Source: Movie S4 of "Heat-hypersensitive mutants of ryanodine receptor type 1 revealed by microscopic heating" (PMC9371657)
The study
RyR1 is a calcium release channel of the endoplasmic/sarcoplasmic reticulum; mutations in it underlie malignant hyperthermia. The authors warm living cells briefly with a focused 1,455-nm infrared laser while imaging calcium, comparing wild-type RyR1 with disease-related mutants.

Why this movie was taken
It is the Y523S example in a set of matching movies, one per RyR1 version. HEK293 cells with doxycycline-induced rabbit RyR1 Y523S are loaded with fluo-4, a cytosolic calcium dye (brighter when calcium rises, though its signal also depends on temperature). Single widefield fluorescence view in pseudocolour; there is no colour key, but it appears to run from black/blue (low) to red/white (high). Base temperature 24 °C; laser power 25.6 mW, about 10 °C of warming in the matching experiments. The heat pulse lasts 2 s, presumably from 0 s on the printed clock, which runs from -5.0 to 10.0 s (76 frames, about 0.2 s apart). Scattered laser light can add to the background during heating. Scale bar 20 µm.

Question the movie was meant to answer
Does cytosolic calcium in Y523S cells change around a brief heat pulse, and if so when and in which cells?

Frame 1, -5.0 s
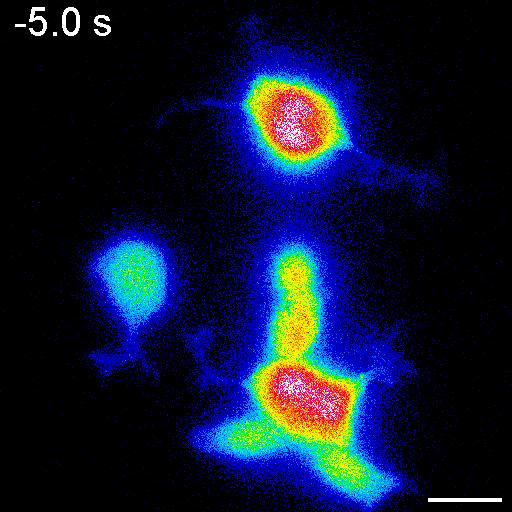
These HEK293 cells carry a calcium store, the endoplasmic reticulum, into which doxycycline has placed RyR1 Y523S. In such cells, cytosolic calcium reflects a balance: SERCA pumps calcium into the ER and plasma-membrane transporters export it, while leak and open channels let it back. In muscle, RyR1 is gated by the voltage sensor of the T-tubule; here, without that machinery, its opening should depend mostly on calcium itself, its ligands and temperature. In other work on HEK293 cells, Y523S made the channel far more sensitive to activating calcium, raised resting calcium and severely depleted the store (PMC4482644). The heat pulse will ask whether a few degrees tip this balance toward release, or toward uptake into a store that probably starts nearly empty, and whether calcium moves during warming or after cooling.

Five seconds before heating, the cells are at 24 °C, attached by thin processes: one isolated cell, a rounded one set apart, and a contacting cluster. Fluo-4 signal differs strongly between them, highest in the isolated cell and the large cluster cell, lowest in the rounded one. That could reflect unequal resting calcium from mutant leak, but fluo-4 is not ratiometric, so dye loading and cell thickness could equally explain it; the bright centres probably mark thicker cell bodies. Each cell's own change over time will be the useful measure.

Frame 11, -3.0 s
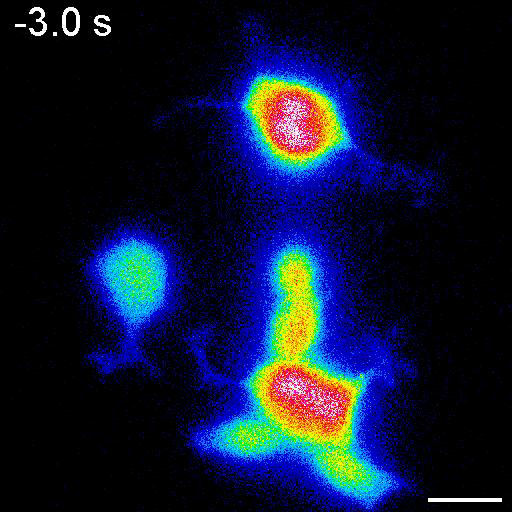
Cytosolic calcium holds steady in every cell over these two seconds at 24 °C: fluo-4 signal in the isolated cell, the rounded one and each member of the cluster stays within frame-to-frame noise, and no cell produces a transient, a wave or a local flash. Whatever calcium leaks through Y523S channels is therefore probably being matched by SERCA uptake and export across the plasma membrane. A steady signal does not show that the leak is small, because a leaky channel with a partly emptied store can also settle at a constant level.

The cells' ranking by brightness is unchanged, so the differences between them are stable properties of each cell, such as dye content, thickness or resting calcium, and none was caught partway through a calcium spike. Two seconds is too short to exclude slow or infrequent spontaneous oscillations, but it gives each cell a flat baseline for judging the heat pulse.

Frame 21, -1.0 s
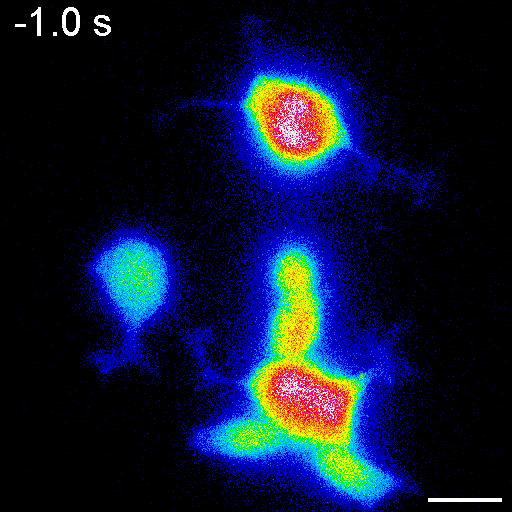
Cytosolic calcium remains steady at 24 °C in every cell: the isolated cell, the rounded one and all members of the cluster keep their fluo-4 levels within frame-to-frame noise, with no transient in any cell body or process. The baseline now covers four seconds, with one second left before the expected pulse. Fluo-4 also shows no obvious fading or gradual rise, so neither dye bleaching nor the imaging light itself is visibly shifting the signal.

If the Y523S channels are opening now, their openings are too few or too scattered to recruit neighbours through calcium-induced calcium release, the positive feedback by which released calcium opens more RyR1. That probably leaves the cells in a stable but possibly sensitised state, in which store content and channel activity sit below the point of regenerative release. A synchronous change after 0 s would therefore be hard to attribute to spontaneous activity.

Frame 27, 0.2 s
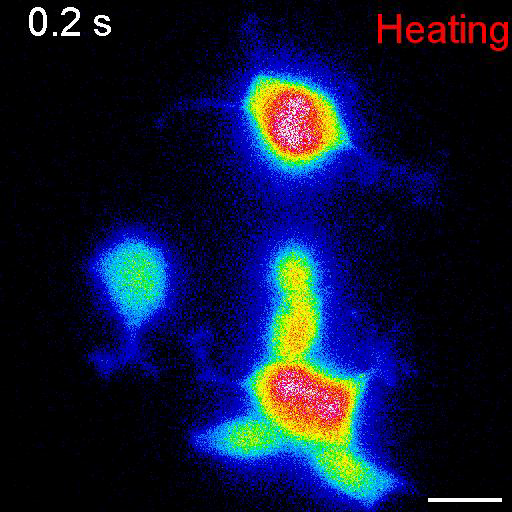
Heating has begun, and in its first fraction of a second no cell shows a burst of calcium release: the heating label is absent at 0.0 s and present at 0.2 s, yet fluo-4 signal rises clearly in no cell body or process. The baseline stayed flat up to that point, so the cells entered the pulse without a spontaneous transient.

The large cluster cell, and less clearly the elongated cell touching it, are slightly dimmer in this one heated frame. Warming lowers fluo-4 brightness and can weaken its calcium binding, so a dip this fast is probably the dye's response rather than calcium removal. SERCA also speeds up with temperature, but would be expected to act more gradually. Dye dimming could also mask a small early release, with scattered laser light partly offsetting it. One frame therefore cannot show that the Y523S channels ignore heat, only that no large synchronous release began at once.

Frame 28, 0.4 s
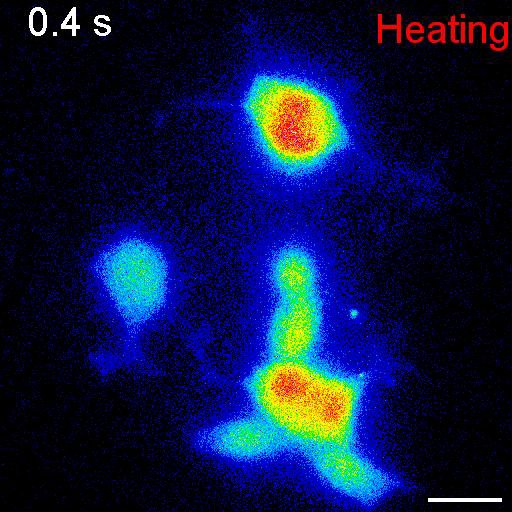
Cytosolic calcium is probably already falling 0.4 s into the pulse, and no cell shows net release. Within one frame fluo-4 drops by roughly a fifth to a quarter in the isolated, elongated and cluster cells, and by about 15% in the rounded one, so the slight dip at 0.2 s is real and shared. Warming does dim the dye, but in the matching wild-type movie at the same laser power most cells lose only about 4% at onset. Dye response alone is therefore unlikely to give so large a fall, though some calcium rise in wild-type cells could mask part of it. Y523S cells should have more resting calcium to lose and an emptied store to receive it, so warmed SERCA, helped by plasma-membrane export, is the likelier cause.

The isolated cell does not dim evenly: the end bearing its thin, curved process has lost about a third, the opposite end only about an eighth. The process end lies farther from the laser focus, which the tiny scattered-light spot beside the elongated cell marks, so extra heat does not explain its lead. Its thinner cytoplasm probably clears calcium sooner than the thick body does.

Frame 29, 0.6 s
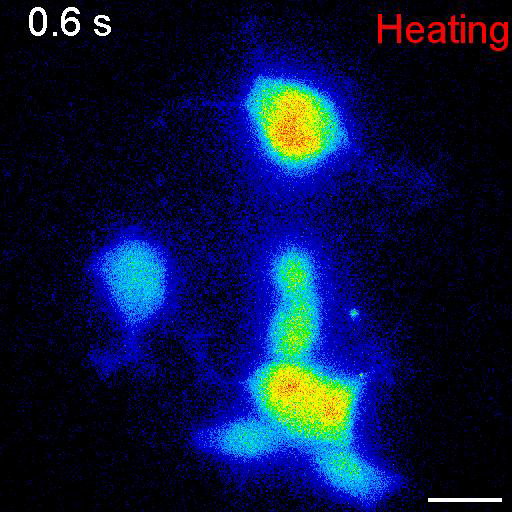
Cytosolic calcium keeps falling in every cell 0.6 s into the pulse, and none yet shows net release. Fluo-4 is down by about a quarter in the rounded cell, a third in the isolated, large and elongated cells, and 40% in the two lower cluster cells. The rounded cell now clearly shares the decline. The elongated cell lies closest to the laser focus, yet the more distant lower cells lose more, so the loss does not follow heating strength as simple dye dimming should. Differences in pump capacity, resting calcium or store filling between cells fit better.

In the isolated cell the end with the thin, curved process is still ahead: it has lost about half its signal while the opposite end has lost little more than a quarter. A fall spread over several tenths of a second and led by one end looks like calcium being removed from the cytosol, probably by warmed SERCA refilling the depleted ER, with thick or nuclear regions emptying later by diffusion. Y523S channels may also be leaking more, but uptake and export outweigh any such release.

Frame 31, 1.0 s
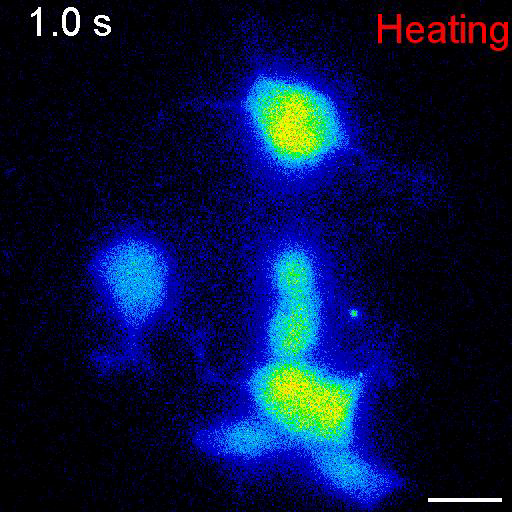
Halfway through the pulse the cells have lost a large part of their cytosolic calcium signal, and heat has driven no visible net release. Through 0.8 and 1.0 s fluo-4 falls on to roughly 55% of its starting level in the isolated, large and elongated cells, below half in the two lower cluster cells, and about 63% in the rounded one. The decline is now slowing, and in the elongated cell it has nearly stopped since 0.8 s, so the cells approach their new levels at different rates. The opposite end of the isolated cell has begun to catch up with the process end.

Bleaching is unlikely given the flat baseline, and warmed dye would not set different levels in neighbouring cells. Faster SERCA uptake and export, working against the raised resting calcium expected of this mutant, remain the better explanation. If so, the ER is filling while Y523S channels are warmed, and a fuller store could favour later release. That last step is a guess, since no cell turns upward.

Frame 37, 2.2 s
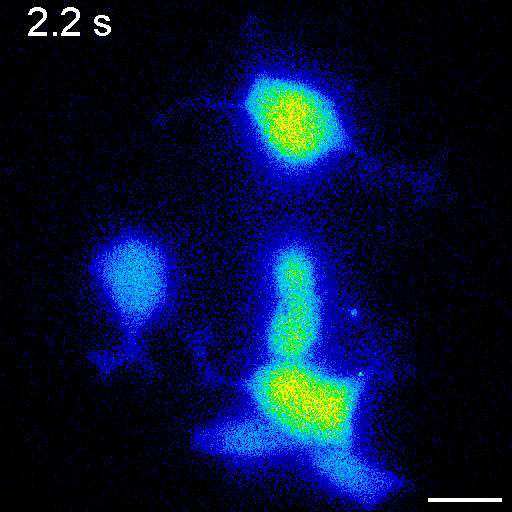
Cytosolic calcium settles at a new, lower balance for the rest of the pulse, with no net release before heating ends. By about 1.4 s fluo-4 is flat in every cell: near half its starting level in the isolated, large and elongated cells, about 40% in the two lower cluster cells, which keep falling a little longer, and about 60% in the rounded cell. A plateau is what faster SERCA uptake and export should reach once lower cytosolic calcium and a fuller ER raise the opposing leak through warmed Y523S channels. A steady temperature would hold the dye flat too, but in the matching wild-type movie the same pulse leaves most cells close to baseline, so dye dimming can be only a small part of this loss.

The laser stops during the 2.2 s frame: the scattered-light spot beside the elongated cell falls to about half and the background darkens. The cell bodies hold or rise by only a few percent. If heating has left the ER fuller, cooling will now slow SERCA while the mutant channels remain easy to open, so the coming second tests for delayed release.

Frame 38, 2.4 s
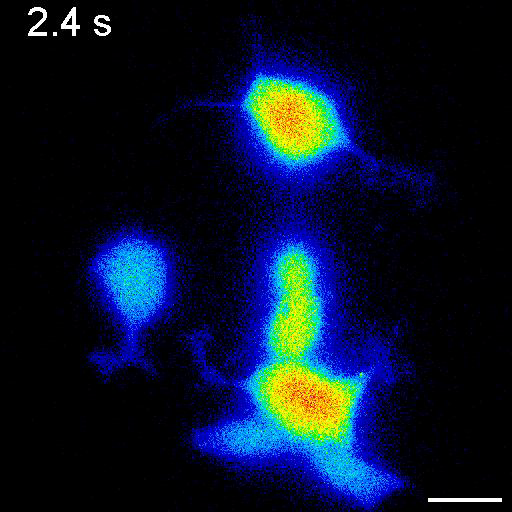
Calcium probably starts returning to the cytosol as soon as heating stops. From 2.2 to 2.4 s fluo-4 climbs from about 55 to 80% of its starting level in the elongated cell and to about 70% in the isolated and large cluster cells, but only to about 71% from 62% in the rounded cell and to less than half in the lower cluster cells. These unequal gains are not in proportion to brightness. In the matching wild-type movie most cells brighten by only a few percent when the laser goes off, so dye recovery should be a small part of the rise.

The rise also has a place of origin. In the isolated cell the end with the thin, curved process jumps from about half to 80% of its starting level, while the opposite end has hardly moved. In the large cluster cell the middle, between its two brightest lobes, gains first. Release from an ER loaded during warming, through leaky Y523S channels while cooling slows SERCA, would fit. In other work, HeLa cells also raise calcium after a heat pulse ends (PMC10220034). No cell has yet passed its pre-heating level.

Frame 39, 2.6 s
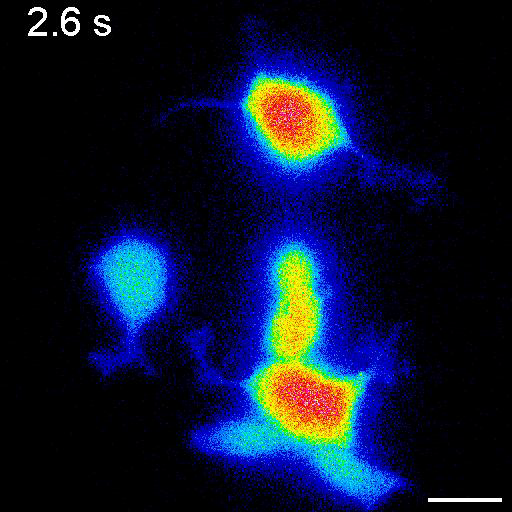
Calcium release spreads across the isolated cell 0.4 to 0.5 s after the laser went off. The end with the thin, curved process has passed its pre-heating fluo-4 level by about 10%, the centre is at about 90%, and the opposite end only at about three quarters. The brightest region sits toward the process end, while the cell outline stays put, so this is a calcium gradient and not movement. Because the opposite end lies nearer the laser focus, uneven cooling does not easily explain the order. The process end probably holds more accessible ER per volume of cytosol, or the thick, perhaps nuclear, body fills from it by diffusion.

The cells are also out of step with one another. The elongated cell is back near its starting level, the large cluster cell and the rounded cell are at about 85 to 90%, and the two lower cluster cells are still below 60%, their thick middles lagging their ends. Recovering dye would bring all cells back on one schedule, so net release through Y523S channels, with SERCA slowed by cooling, is the better reading.

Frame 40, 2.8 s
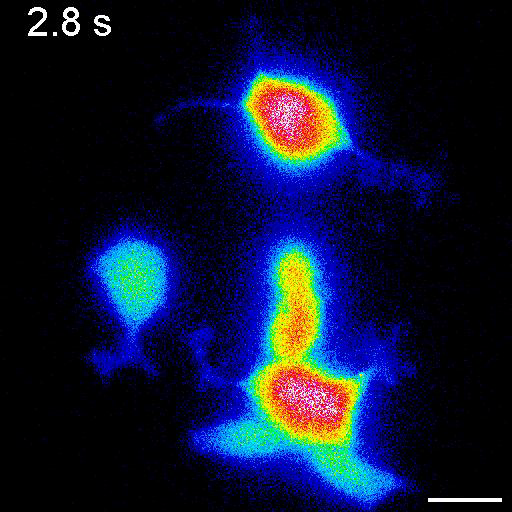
The elongated cell has now passed its pre-heating fluo-4 level, by roughly 5 to 10%, which dye recovery on cooling cannot produce: its cytosolic calcium is above rest. The end of the isolated cell with the thin, curved process is higher still, about 20 to 30% above its own start, while the opposite end remains about 15% below. The rounded cell has just regained its level and the large cluster cell almost has. The two lower cluster cells are at only about two thirds.

The rise is slowing slightly in the isolated and large cells but not in the rounded and lower ones, so each cell follows its own course. Leak from the ER through Y523S channels while cooled SERCA recaptures less is the likely source, and released calcium may be opening more channels. The persisting gradient in the isolated cell supports release that began at the process end; calcium then reaching the thicker body by diffusion, by recruiting channels along the way, or both, would carry it across. Cell thickness alone would not make one end overshoot first.

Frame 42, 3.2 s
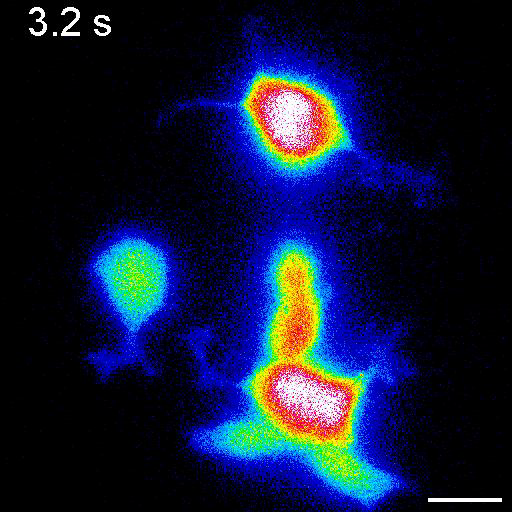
Net calcium release into the cytosol is now clear in four of the six cells. By 3.2 s the isolated cell exceeds its pre-heating fluo-4 level by about 10% in its core and more around its margin, the large cluster cell by a similar amount, and the elongated and rounded cells by about 20%. Signal above the starting level about a second after the laser went off cannot be dye recovery. The two lower cluster cells are still climbing and remain about 10% short of their own start.

The isolated cell's release has reached its far end, which only now passes its starting level, about half a second after the end with the thin, curved process did. That delay over roughly 20 µm supports release starting at the process end and spreading, which is slower and smoother than the sharp front of an explosive wave. Y523S channels probably release calcium through much of the ER, reinforced by calcium-induced opening, while cooled SERCA lags. The cells' own IP3 receptors could contribute. The two brightest cores are near the top of the display scale, which hides part of their rise.

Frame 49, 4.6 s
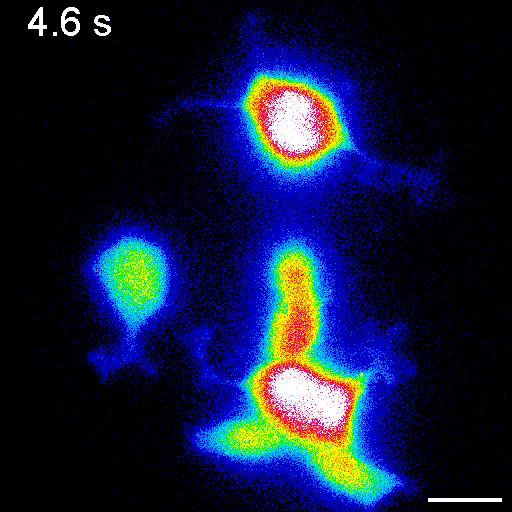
Cytosolic calcium now exceeds the pre-heating level in all six cells. Between 3.2 and 4.6 s the two lower cluster cells make the largest gains, passing their own starting fluo-4 level at about 3.5 s and reaching about 20% above it. The rounded cell also gains strongly, to nearly 40% above its start, the largest proportional rise of any cell although it looks dim. The elongated cell has nearly levelled off at roughly 20 to 25% above. Recovering dye should scale all cells alike, so this divergence points to slow calcium release, with each cell's gain set by its channel number, store content and SERCA activity.

In the isolated cell the end with the thin, curved process has passed its peak and is declining, while the opposite margin still climbs to nearly 30% above its start; the core is too close to the top of the display scale to follow. Calcium is therefore evening out across this cell as the earlier-releasing end clears. The climb elsewhere is gradual, with no spike or travelling front, which suggests leak through Y523S channels with modest calcium-induced reinforcement.

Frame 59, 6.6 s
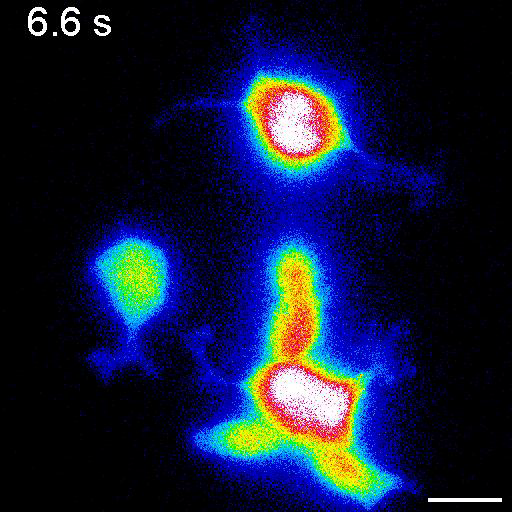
Cytosolic calcium stays above the pre-heating level in every cell, but the cells are at different stages of the response. The two lower cluster cells, which started late, continue to rise until about 6 s: one reaches about 30% above its starting fluo-4 level and the other about 25%. The rounded cell holds near 40% above and the elongated cell between about 15 and 25%, both nearly flat. The isolated cell is already falling, by about 5% of its starting level around its margin over these two seconds, and its saturated core shrinks. The large cluster cell is just past its peak.

No cell produces a spike or a second wave. With heat long dissipated, signal this far above the starting level means calcium is held up by a new balance, in which leak through Y523S channels is matched by SERCA uptake and plasma-membrane export. The isolated cell, one of the earlier to release, is the first to clear, as expected if its store empties or its channels close earlier. Bleaching cannot explain its decline, because the lower cells rise under the same illumination and the baseline was flat.

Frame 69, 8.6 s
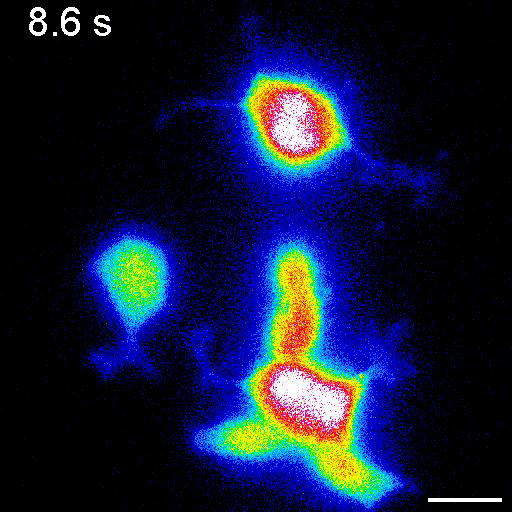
Some cells are now slowly clearing calcium while others hold it. Fluo-4 declines most in the isolated cell, by about 5% of its starting level around its margin over these two seconds, and its saturated core thins. The large cluster cell and the lower cell that peaked highest fall by about 3 to 5%. The rounded cell, the other lower cell and the elongated cell stay nearly flat. The decline in the isolated cell continues the one seen at 6.6 s, so it is a sustained clearance and not noise.

Heat should have dissipated seconds ago, and bleaching is unlikely, since the baseline was flat and neighbouring cells do not decline. In the falling cells SERCA and plasma-membrane export now slightly outpace leak through Y523S channels, as release wanes with store depletion or channel closure; in the others the two remain matched. All cells are still above their pre-heating level. No cell shows a second release or oscillation.

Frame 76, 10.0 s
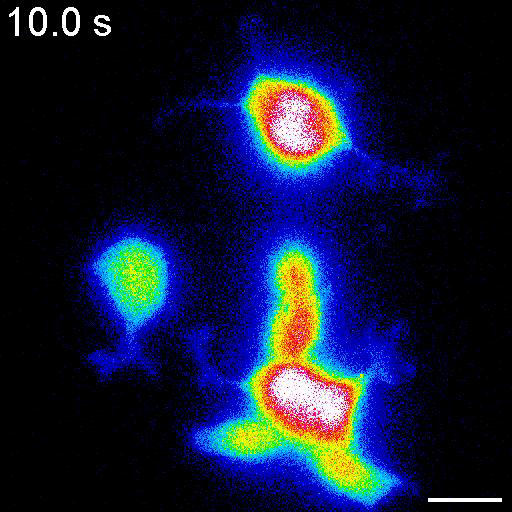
Cytosolic calcium is still above rest at the end, and the clearance seen at 8.6 s continues at a slower pace. Over the last 1.4 s fluo-4 slips by a further 2 to 3% of its starting level around the isolated cell's margin and in one lower cluster cell, and barely changes elsewhere. No cell fires a second release, wave or oscillation. At 10.0 s the rounded cell is about 35% above its pre-heating level, the lower cluster cells about 25%, the elongated and large cells roughly 15 to 25%, and the isolated cell about 10%.

Almost eight seconds after heating, leak through Y523S channels is therefore nearly balanced by SERCA uptake and plasma-membrane export, but at a higher calcium level than before. Across the movie, the cells lost calcium signal during warming far beyond what wild-type cells lose under the same pulse. They then overshot after cooling, each at its own time and by its own amount. This favours uptake into a depleted ER during heating, followed by slow release once SERCA cools, and it leaves every cell short of full recovery.

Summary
Cytosolic calcium reflects ER release through RyR1 Y523S and other leaks, opposed by SERCA uptake and plasma-membrane export. At 24 °C these fluxes balanced, with flat fluo-4 signal from -5.0 to 0 s. During heating every cell lost signal, clearly by 0.4 s, settling by about 1.4 s near half its starting level (about 60% in the rounded cell, 40% in the two lower cluster cells). Most wild-type cells in the matching movie stay within a few percent of baseline, so warmed dye is probably a minor part and calcium itself fell. In other work Y523S raises resting calcium and severely depletes the ER (PMC4482644), so warmed SERCA refilling that store is the likely cause. The laser stopped during the 2.2 s frame, and signal rose from 2.4 s. The elongated cell passed its starting level at about 2.6 s, the isolated, large and rounded cells at about 2.8 s, the two lower cluster cells at about 3.5 s. In the isolated cell, release began at the end with the thin, curved process and took about half a second to cross. All cells peaked roughly 15 to 40% above baseline and were still above it at 10.0 s. Probably cooling slows SERCA while leaky channels empty the freshly loaded store, and calcium-induced release reinforces the leak.

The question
Yes, calcium changes in all six cells: a fall during heating, then an overshoot after it. The rounded cell overshoots most in proportion, although it is dim. Once the cells are back at base temperature, dye recovery cannot explain signal above baseline, and the outlines stay put. The late rise is clear. The fall is fairly secure from the wild-type comparison, though a small calcium rise in wild-type cells could hide some dye dimming, and some early release under the Y523S fall cannot be excluded. Amplitudes are approximate, and display saturation hides part of the brightest cores. In the matching movies R164C cells release during heating, whereas Q156K cells fall and then rise slowly, so the timing differs between these movies; one movie per version cannot prove that the mutation sets it.

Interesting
First, the lower cluster cells lose most during heating and overshoot latest, although they touch the large cell, which leads them. They lie farther from the laser focus than the large cell, but less heat would not give a deeper fall. They may have emptier stores, more SERCA or fewer channels. The delay is certain, its cause is not. ER calcium imaging with RyR1 staining would help.

Second, calcium stays raised about 8 s after heating, clearing slowly in the isolated, large and one lower cell. Release may continue, or store loss may have opened store-operated entry. The persistence is clear, the mechanism is a guess. An ER calcium sensor, calcium-free medium and an Orai blocker would test it.

Third, calcium moves unevenly inside cells. The process end of the isolated cell both falls and rises first, although it is farther from the focus. The middle of the large cell leads its two bright lobes, so its core looks single at 2.4 s, and thick middles lag in the lower cells. Thick or nuclear compartments probably exchange calcium with the cytosol by slower diffusion. The order is clear, the nuclear identity is a guess. A nuclear marker and confocal imaging would decide.

